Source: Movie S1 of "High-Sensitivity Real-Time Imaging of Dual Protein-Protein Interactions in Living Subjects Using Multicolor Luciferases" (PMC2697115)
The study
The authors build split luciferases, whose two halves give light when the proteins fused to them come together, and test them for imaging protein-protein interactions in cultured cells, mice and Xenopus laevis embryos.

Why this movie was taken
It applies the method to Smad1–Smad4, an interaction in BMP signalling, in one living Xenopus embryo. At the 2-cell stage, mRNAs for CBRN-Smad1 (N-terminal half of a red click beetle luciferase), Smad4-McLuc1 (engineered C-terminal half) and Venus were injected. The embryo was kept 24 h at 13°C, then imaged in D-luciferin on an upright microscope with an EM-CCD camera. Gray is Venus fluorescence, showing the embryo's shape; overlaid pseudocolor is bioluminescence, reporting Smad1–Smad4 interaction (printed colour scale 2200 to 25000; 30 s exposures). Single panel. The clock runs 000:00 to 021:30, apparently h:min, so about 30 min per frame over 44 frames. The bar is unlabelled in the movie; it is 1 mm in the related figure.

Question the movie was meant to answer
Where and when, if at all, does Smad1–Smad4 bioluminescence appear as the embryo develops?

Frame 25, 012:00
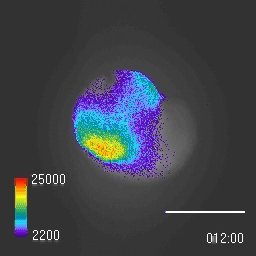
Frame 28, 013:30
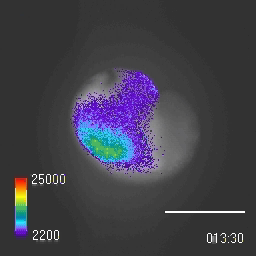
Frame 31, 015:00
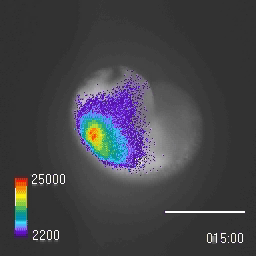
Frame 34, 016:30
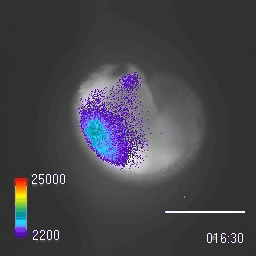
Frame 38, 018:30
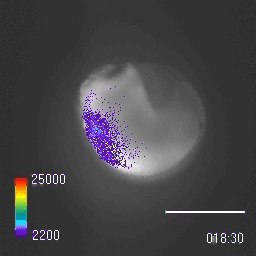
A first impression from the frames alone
A compact Smad1–Smad4 focus brightens for about 1 h, then collapses while the rest of the embryo wanes. Frames: the broad core splits into two peaks at 014:00. One sharpens to near the top of the scale by 015:00, then falls to a little under half by 016:30 with little displacement. The neighbouring peak and the opposite domain do not follow. Established: receptor-driven Smad complexes are reversible, and feedback inhibitors such as Smad6/7 can limit BMP responses. Inference: this could be a local, self-limiting pulse of signalling, which a slow embryo-wide loss of luciferin or reporter would not produce. Total light does not rise and the lit area shrinks up to 015:00, so folding, or luminous tissue thickening toward the camera, is a strong alternative for the rise. It explains the later drop in total light less well.

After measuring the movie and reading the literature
Glowing spot brightens, then fades, in frog embryo
In the one frog embryo filmed with a light-emitting reporter of BMP signalling, one patch brightened about 1.6- to 2-fold over 1.5 hours and then faded together with the tissue around it; an earlier turn of the embryo changed local brightness even more, so the movie cannot show that signalling pulsed.

The tests that would decide the cause cannot be run on this movie: an always-on luciferase for comparison, more embryos, finer sampling and phospho-Smad1 staining. One test that could be run came out against a signalling reading. When the embryo visibly turns, at frames 20-21, local brightness changes by more than it does in the event (excess log2 up to 2.8 in three-frame windows, against 1.74). Changing the view can therefore make changes of this size.

What is seen: the embryo carries two halves of a luciferase on Smad1 and Smad4. Both flanks glow by about 10 h and then wane. During the waning, 1 patch in this 1 embryo brightens smoothly over frames 28-31 and falls by 34. The gain is about 2-fold at a fixed pixel and 1.5- to 1.7-fold when the window follows the patch. The neighbour named by the first reader does not rise (10.8 to 9.3 thousand). Of five surrounding points inside the embryo, however, two rise, one is level and two fall, and the largest gain lies beside the peak, as a shifting pattern would give. On the other hand every ring out to 24 pixels gains light, so simple gathering of nearby tissue is not enough, and the patch keeps roughly its place relative to a dark pit at the head end.

The collapse is shared. Rings out to 24 pixels fall to 0.41-0.48, and all five surrounding points fall. The patch remains about 1.5 times brighter than its neighbour at frame 36, having started equal. A local gain on top of a general fade describes this; a self-limiting shut-off is not needed.

What is untested is the cause. Changing light geometry is likeliest, a true local rise in Smad1-Smad4 association is possible, and metabolic changes are open. Fluorescence is hidden by the overlay at the patch. On the opposite side a faint spot re-brightens in frames 33-35, too near the display threshold to count as a repeat. The Smad2 movie, 0 of 1, is younger and uses another probe.

The paper's passages describe only the broad domain, stronger to stage 26; its stage 23 still has a hot patch I could not match to this movie, which dims about nine-fold. Fig S4 shows that such fragment pairs can reverse within about 40 minutes, so a pulse is possible, not shown. The nearest paper opened, in fly embryos, already reports local and transient BMP signals. What remains new is one unexplained patch in one frog embryo.

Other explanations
Genuine local rise in Smad1-Smad4 association, superimposed on the fade: about 25% in all. For: gain in every ring to 24 px, the focus roughly keeps its place relative to a pit, and in cultured cells the probe depends on Smad1 phosphorylation sites (Fig 3A), while fragment pairs reverse within about 40 min in lysates (Fig S4). Against: n=1, 30-min sampling, no always-on luciferase, 2 of 5 surrounding points rise too, geometry control larger.
Self-limiting pulse with its own shut-off: about 7%, contained in the 25%. Against: the fall is shared (focus 0.38; 5 of 5 surrounding points 0.28-0.67). For: focus/neighbour ratio relaxes from 2.0 to 1.5.
Refocusing alone: about 5%; blur lowers the residual only from 14.0% to 11.0%.
Local ATP, oxygen, luciferin or probe-amount change: about 12%; not testable, as Venus is masked at the focus.
Display artefact or spliced frames: about 3%; peak below 25000, one colour bar, all successive frames differ.

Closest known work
Nearest, PMC11381920 (opened, passages): live Drosophila embryos (n=5), BMP signal by nuclear Med-GFP goes from broad and weak to a narrow intense peak, and dorsal-lateral cells see only a transient. Same: local and transient BMP signal in a living embryo. Differs: fly blastoderm, Smad4-homologue localisation, minutes, resolved nuclei.
PMC2697115 (opened): same movie and reporter; broad domain and a stage 23 hot patch, no time course of a focus.
PMC6440972 (opened, passages): transient SMAD4/SMAD2 responses to TGF-beta by luciferase imaging; NIH-3T3 cells.
PMC3613406 (opened, passages): BMP2 gives wave-like target-gene output in C2C12 cells; not Smad1-Smad4 binding.
PMC6234031 (abstract only): SMAD1 signalling stable, SMAD2 transient, in human gastruloids; argues against expecting a Smad1 pulse.
Left as new: only this patch in this one frog embryo, cause unknown.

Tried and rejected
Saturation, duplicate frames, changed scale: none. Refocusing as full cause: weak. Inflow from the nearest ring: not depleted, but a shift of the pattern is not excluded. Focus-specific collapse: rejected. 'Neighbours do not rise': narrowed to the named neighbour and 3 of 5 surrounding points. Offset choice: does not change direction. Venus as thickness control: masked. Could not be run: always-on luciferase ratio, more embryos, finer sampling, phospho-Smad1 staining.

